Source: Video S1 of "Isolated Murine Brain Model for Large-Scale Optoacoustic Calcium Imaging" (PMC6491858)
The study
The authors remove whole mouse brains, cleared of blood by perfusion, keep them in oxygenated artificial cerebrospinal fluid, and test whether optoacoustic imaging (ultrasound emitted by tissue that absorbs light pulses) can follow calcium signals in them.

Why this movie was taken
It is a simultaneous recording of one isolated brain from a Thy1-GCaMP6f mouse, which expresses a genetically encoded calcium indicator. Pentylenetetrazol (PTZ), an epileptic drug that interferes with GABA signalling, is injected into the cortex at time 0. Excitation is pulsed 488 nm laser light. Left: planar wide-field fluorescence, grey scale, 0 to 50% change over baseline (ΔF/F0). Right: maximum intensity projection of the optoacoustic volume, black-red-yellow-white scale, 0 to 75% change (ΔOA/OA0). The dashed line outlines the brain. Labels: OL, olfactory bulb; LC and RC, left and right cortex; CB, cerebellum. Scale bar 4 mm. A clock in seconds is printed between the panels, but not in the first frame; the last reads 96 s.

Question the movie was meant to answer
Does either signal change around the PTZ injection, where and when, and how do the two kinds of image compare?

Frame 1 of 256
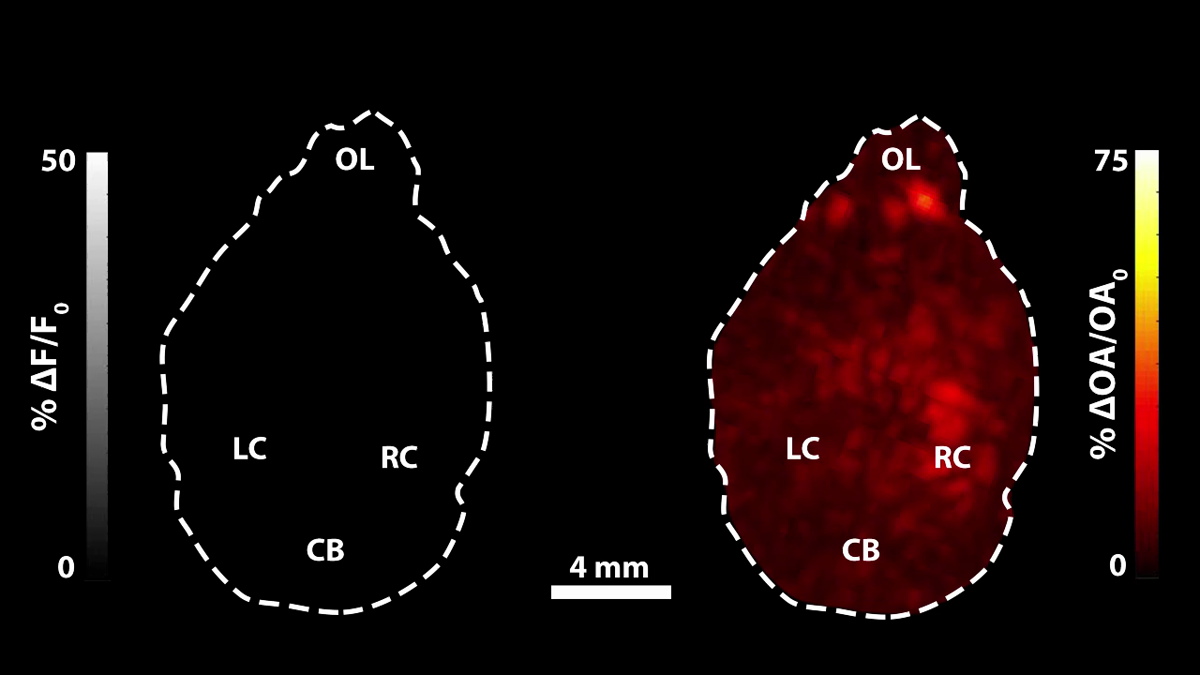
This is a whole mouse brain kept alive without circulation: its cells depend on oxygen and glucose diffusing in from the artificial cerebrospinal fluid, so tissue near the surface is probably best supplied. In Thy1-GCaMP6f mice, the indicator is known to sit mainly in excitatory projection neurons, including cortical pyramidal cells. When these fire, calcium enters through voltage-gated channels and glutamate receptors and binds GCaMP, which then absorbs more 488 nm light and fluoresces more brightly. The same event should therefore raise both fluorescence and optoacoustic signal, and with blood washed out, haemoglobin should no longer dominate absorption. Normally GABA opens chloride channels that restrain pyramidal cells; PTZ blocks these GABA-A receptors, so the experiment asks whether disinhibited neurons in this isolated tissue can still produce a large calcium response.

The resting state of the neurons cannot be read from this frame, which is probably before injection but carries no clock. The fluorescence panel is empty, without even a tissue background, so it says nothing about superficial firing. The optoacoustic map is weak and patchy, strongest at the base of the olfactory bulb and in the right cortex. These patches cannot be taken as firing: a maximum projection favours positive noise, though real activity, superficial or deep, is not excluded either.

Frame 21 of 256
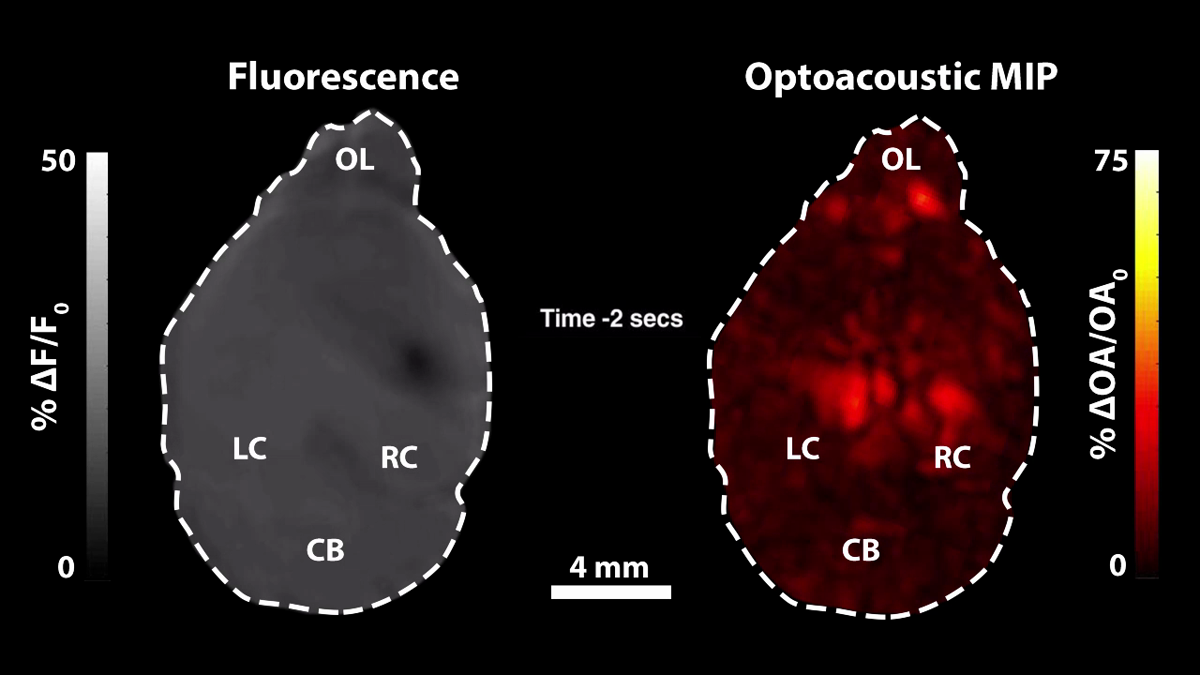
The brain is still in its pre-injection state at −2 s, so nothing here can be a PTZ response. Fluorescence sits at a low level, about 11–13%, from olfactory bulb to cerebellum. Firing neurons would be expected to raise GCaMP signal unevenly, so this level is probably an offset from illumination or the chosen baseline.

The cortex is not quite uniform against it. One focus in the anterior right cortex stays at only 2–5%, with a fainter streak running from it forward and toward the midline. A small wedge at the posterior midline, where the hemispheres diverge, also lies about 2 percentage points below its surroundings. Silenced neurons are possible. A needle already in place, shading or pressing on the tissue, seems likelier for the focus and streak, but a reference taken when these places were brighter would look the same.

Optoacoustic patches now flank the midline, the left one waxing and waning but stronger by −2 s. Their recurrence, like that of the olfactory patches, argues against purely random noise. Without a fluorescent counterpart, though, deep spontaneous activity cannot be separated from movement or reconstruction effects.

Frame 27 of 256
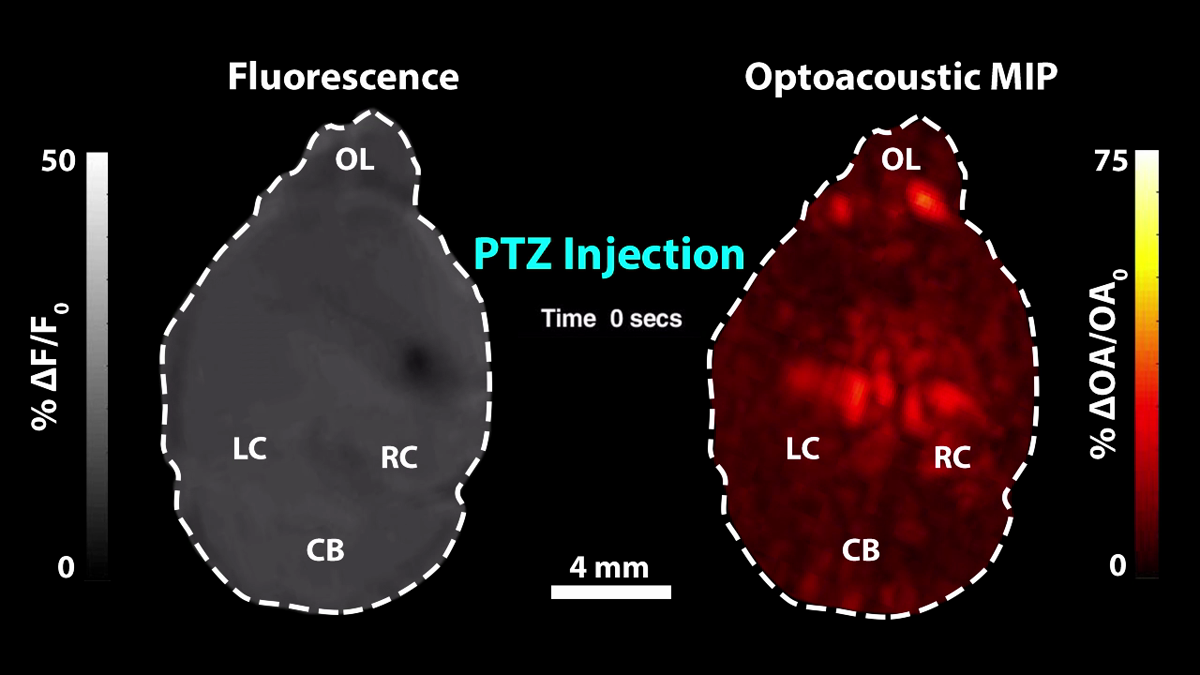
The cortex has just received PTZ, but its neurons show no calcium response to it yet. No bright rim appears around the dark focus in the right cortex, which stays 7–8 percentage points below its surroundings. That focus predates the injection, so the drug cannot have silenced its cells. A delay is expected: PTZ must spread and block enough GABA-A receptors, and pyramidal cells must then excite one another before many fire together. Less than a second has probably passed.

The tissue is not quite still, however. In the few seconds before injection the posterior midline wedge brightens until it is level with its surroundings, the streak beside the focus thins, and the left anterior margin of the brain brightens by about 3 points. A change that starts before the drug cannot be a PTZ response; a slight shift of the brain, perhaps as the needle was handled, is likelier.

The optoacoustic patches beside the midline fade by −1 s and return at 0 s, no stronger than before. The optoacoustic background also rose briefly before injection without matching fluorescence, pointing to measurement fluctuation. These fluctuations set the level a real response must exceed.

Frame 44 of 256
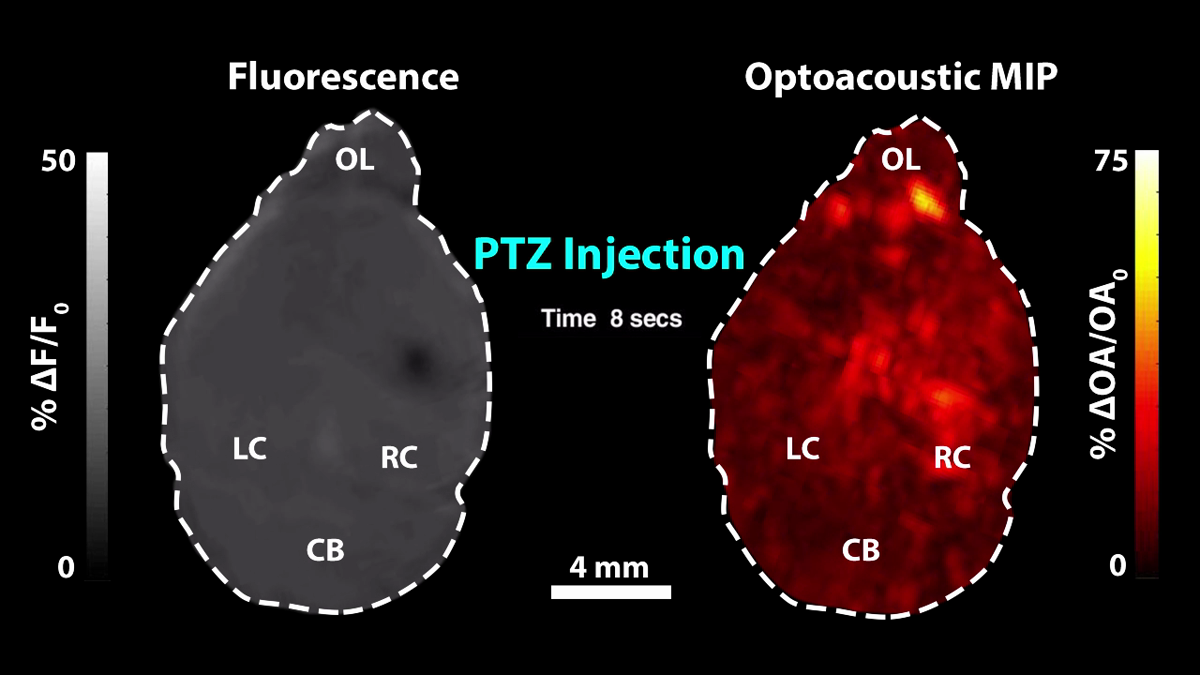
Eight seconds after PTZ, the superficial cortical neurons around the injection still show no visible calcium response: the dark focus lies 6–7 percentage points below its surroundings, without a bright rim. The one surface change is at the posterior midline, where the wedge is now about 2 points brighter than its surroundings. It was already brightening before the drug, so slow drift or movement is a likelier cause than PTZ. Diffusion alone would probably carry a small molecule like PTZ only a tenth of a millimetre or two in this time, so too few pyramidal cells may be disinhibited to recruit their neighbours, although injection pressure could push the drug further.

The optoacoustic signal has become lopsided. The left paramedian patch fades within about 4 s, while the right one, roughly a millimetre behind and medial to the dark focus, persists and strengthens modestly by 8 s. Deep neurons near the injection could be starting to respond, out of reach of wide-field fluorescence. However, that patch predates PTZ, and the background and distant olfactory focus rise too, the latter most strongly. A shared cause such as tissue displacement, fluid pressure or baseline drift therefore remains at least as likely as an early seizure focus.

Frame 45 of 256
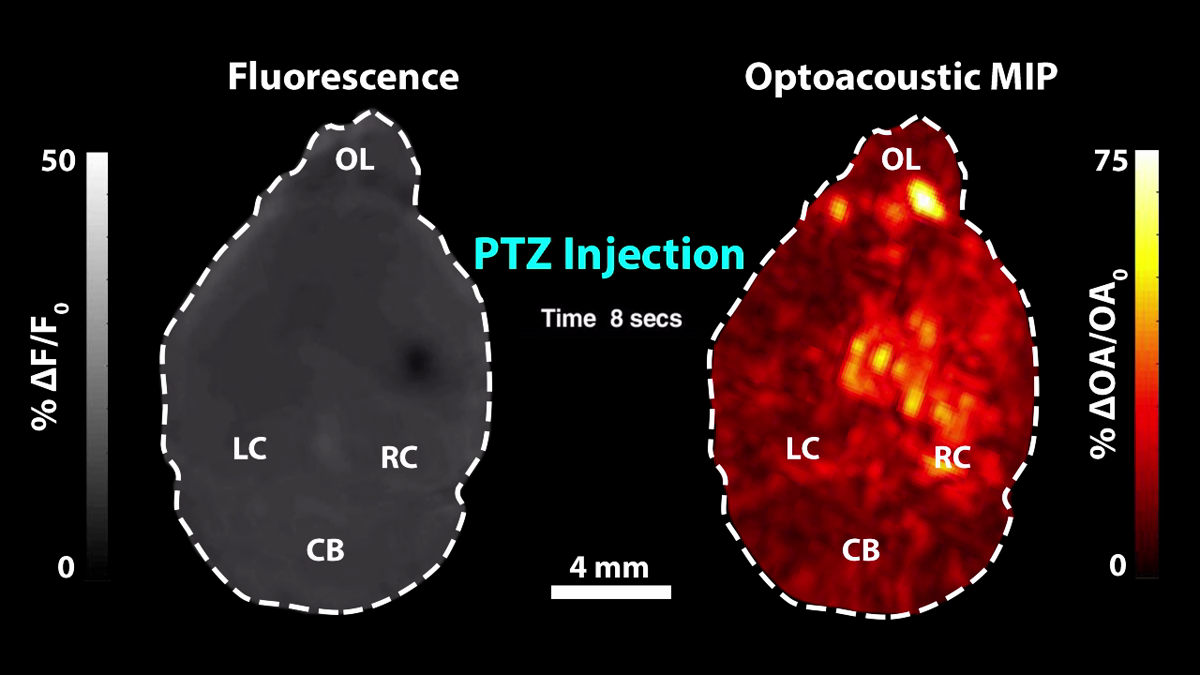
The whole brain's optoacoustic signal jumps within a single frame, about 0.4 s. A cluster of patches, the brightest around 50%, stands out from just across the midline to behind the dark focus. Yet the lateral left cortex, the general background and the olfactory foci each gain about 40% of their previous value in the same step, against about 60% for the cluster. This is too fast for PTZ spreading by diffusion. Synaptic recruitment of already disinhibited neurons could be this quick, but it would hardly reach every region at once and in similar proportion.

Fluorescence shows no step anywhere, neither in the cortex nor along the brain's margins. The two signals share their laser pulses, so brighter pulses should have raised both. Movement within the tissue, a change in acoustic coupling or a reconstruction effect fits better, since a maximum projection turns any added fluctuation into an apparent rise. The excess in the cluster could still include deep neurons, perhaps in the hippocampus, where Thy1-GCaMP6 lines express strongly [PMC4177405], though little 488 nm light reaches such depths.

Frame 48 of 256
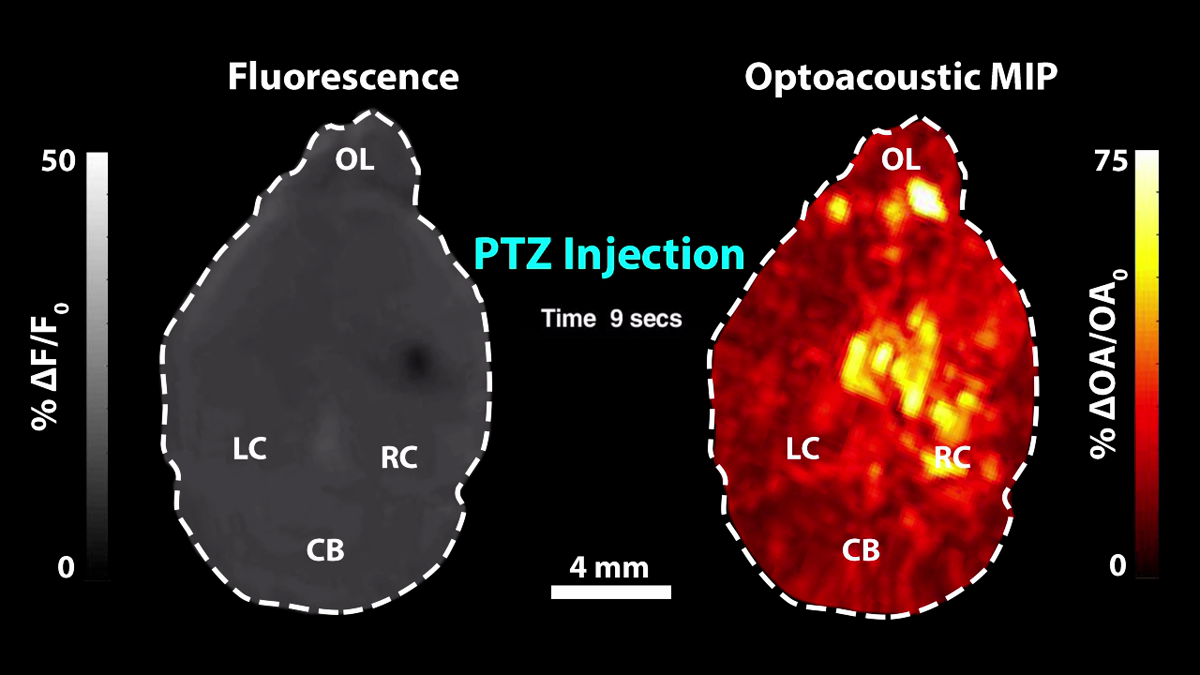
The optoacoustic rise builds over about a second, and it still involves the whole brain rather than the right hemisphere alone. The midline cluster climbs to about 65% and the right cortical patches to about 60%, brightening in place with no front moving away from the injection site. Compared with the seconds before the jump, the lateral left cortex also roughly doubles, the cerebellum gains well over half, and the olfactory foci climb in parallel, the larger one to the top of the scale. The cluster and the posterior right cortex rise nearly threefold, so a deep local response could be added to the shared one. If neurons are responsible there, calcium from successive discharges would sum into such a climb, because GCaMP6f clears within a few hundred milliseconds.

Persistence argues against a momentary jolt, but lasting displacement or swelling from injected fluid would also persist, and temporal smoothing could turn a step into a ramp. Fluorescence shows no matching surge. Within the dark focus it gains only about one percentage point since the jump, too little to show that superficial neurons are firing.

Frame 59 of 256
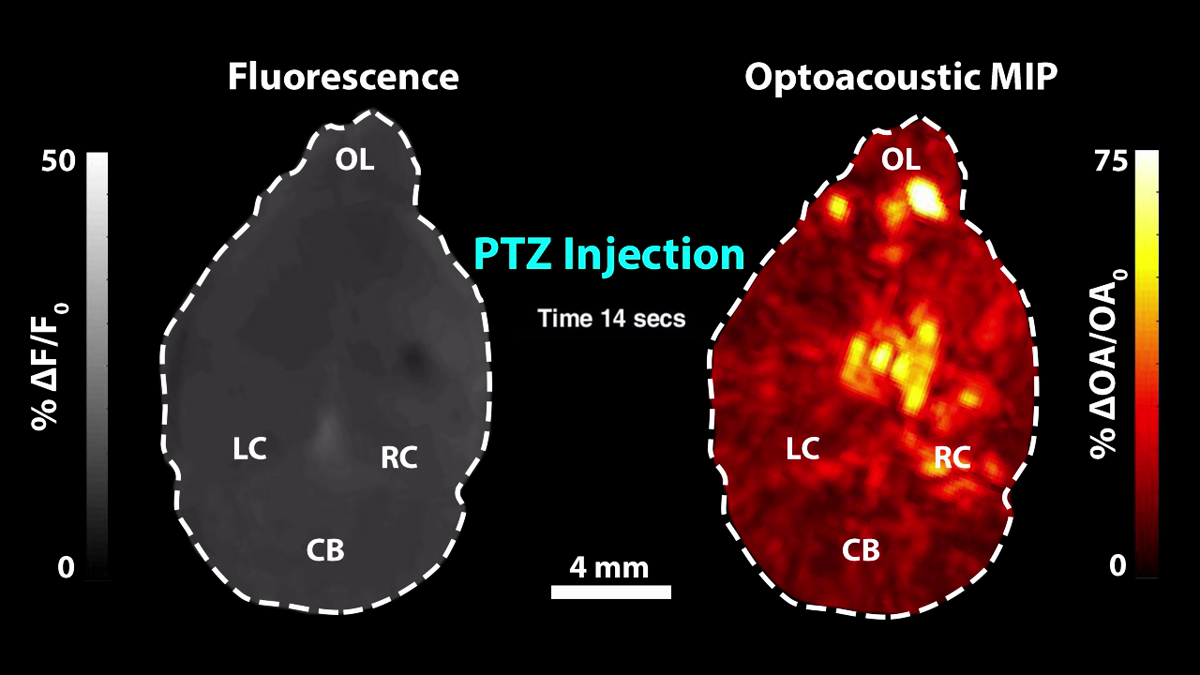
The cells at the injection site may be starting to respond at the surface. The dark focus brightens smoothly by almost one percentage point per second, from about 6 to 2 points below its surroundings, and cortex lateral to it edges above the field. Calcium slowly accumulating in disinhibited neurons would look like this. So would a needle or tissue easing away, and the left margin of the brain darkens by about 3 points in the same seconds, so some movement is likely. The posterior midline wedge continues the slow rise that began before injection and is now about 4 points bright.

The optoacoustic response levels off at about 10–12 s and then partly subsides. The right cortical patches lose most, while the cluster around the midline weakens less. A single calcium transient would clear from GCaMP6f faster than this, so if neurons are the source, their discharge is waning gradually. The background falls too, as it would if displaced tissue were relaxing. The main olfactory focus stays at the top of the scale, so it cannot show whether it follows. The wedge does not match the optoacoustic cluster.

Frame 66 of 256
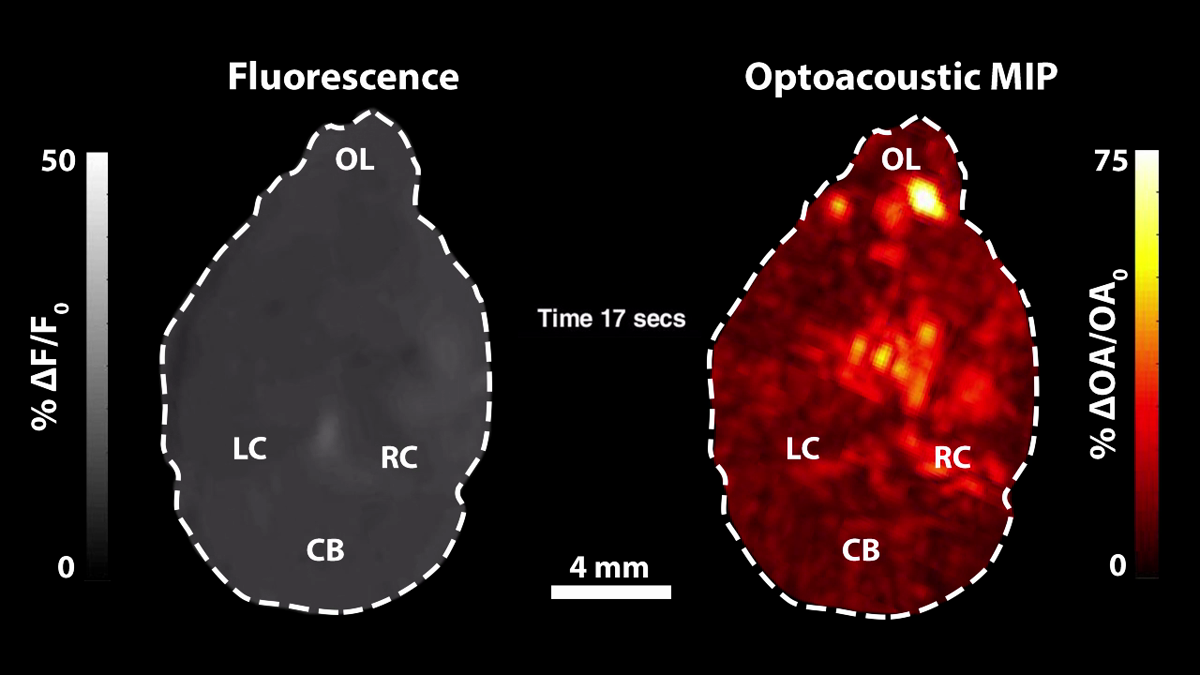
The right cortex around the injection site now rises above its surroundings in fluorescence for the first time, consistent with superficial pyramidal cells escaping GABA inhibition. An arc lateral to and behind the site stands about 3 percentage points above the field, and the dark focus has brightened until it is level with it; the opposite cortex does neither. Local recruitment at the drug source would look like this, but so would tissue rebounding or becoming unshaded. The injection caption disappears after 16 s, yet the focus takes no step then: its climb has been steady since about 9 s, which a needle withdrawn in one movement would not produce. If the caption marks delivery, PTZ entered over many seconds.

The midline optoacoustic cluster keeps fading, to roughly 35–45%, with the background and the smaller olfactory focus, so the two methods are moving in opposite directions. A weaker, broader optoacoustic patch behind the injection site overlaps the arc, a possible first match between methods, though an optoacoustic focus was already there. The posterior midline wedge persists.

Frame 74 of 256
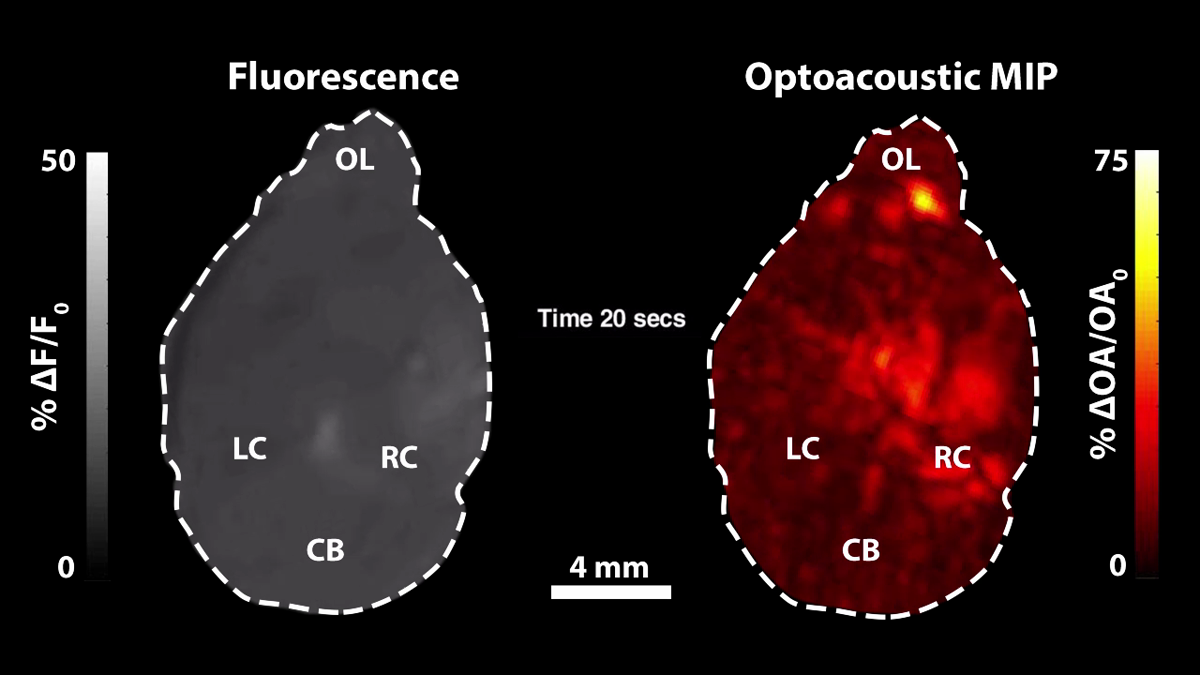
The right cortex around the injection site now looks like the better candidate for a PTZ response, while the midline cluster looks less like firing neurons. That cluster rebounded to about 45–50% at 17–18 s, weakened from 19 s, then dropped mostly below 35% by 20 s. GCaMP6f could unload calcium that fast if a discharge stopped, but the olfactory foci and the background fall with it. Disinhibited neurons would have to stop together at distant sites, so tissue settling back after injection is probably the simpler cause.

Lateral to the cluster, a broad optoacoustic patch resists this fall and stands out at 20 s, near the persistent fluorescent arc. Superficial pyramidal cells there may be holding raised calcium as PTZ blocks their inhibition, though the patch's shape has fluctuated since 17 s. A small bright fluorescent spot also emerges at the injection site. It lies within about 0.2 mm of the former dark focus and continues the same steady climb, so one process, such as calcium loading or altered tissue around the needle, probably explains both. The rise stays local, without spread to the left cortex.

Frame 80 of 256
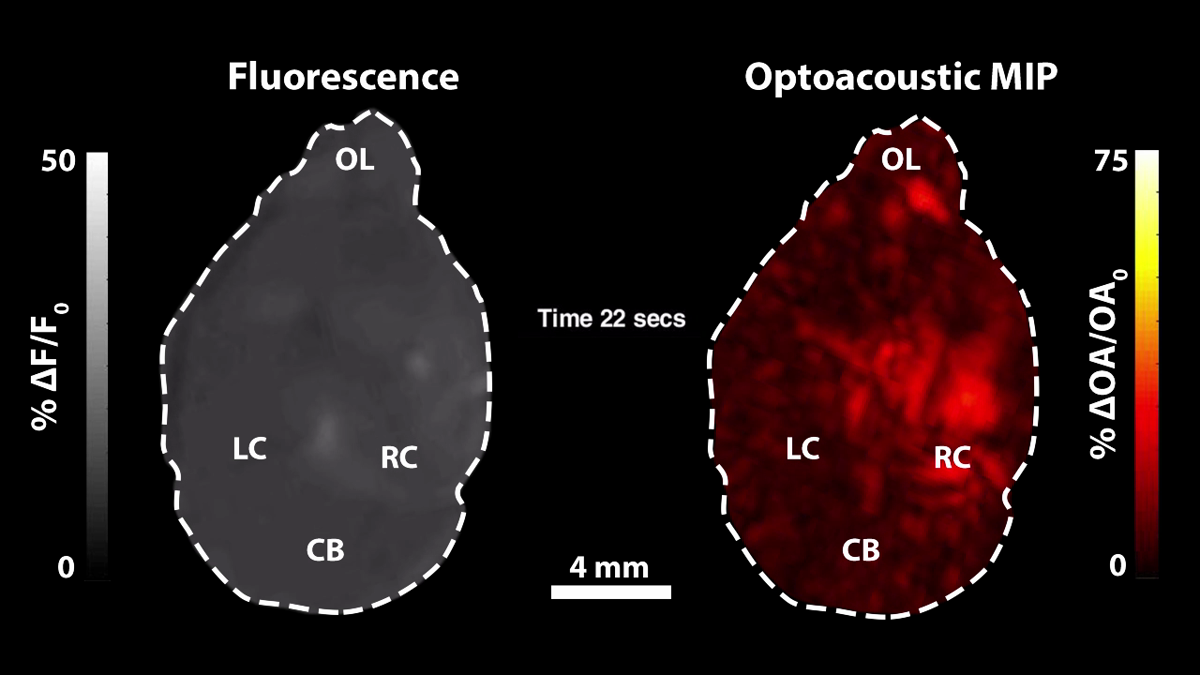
The right cortex behind the injection site now gives the strongest optoacoustic signal in the brain, because it holds on while other regions decline. Its broad patch rises modestly to about 35–40% by 21–22 s, as the midline cluster and the olfactory focus both fall to roughly 30% or less. A purely shared cause, such as the whole brain settling, would not easily spare one patch, so local calcium entry into disinhibited pyramidal cells becomes more plausible, though local swelling from the injected fluid could also persist.

Fluorescence agrees only in part. The spot at the injection site becomes clearer, but it lies about 1 mm in front of the optoacoustic peak, and the surrounding arc fades slightly. Perhaps deeper neurons stay active as superficial ones quieten, or the spot is needle-damaged tissue whose cells have leaked in calcium.

A faint fluorescent disturbance also appears in the anterior left cortex: a dimmer patch drifts toward the midline, followed about 1.5 mm behind by a brighter one. Both differ from their surroundings by only 1–2 points. A calcium wave would not be led by dimming, so shifting tissue or fluid is likelier. A left paramedian optoacoustic patch merely flickers.

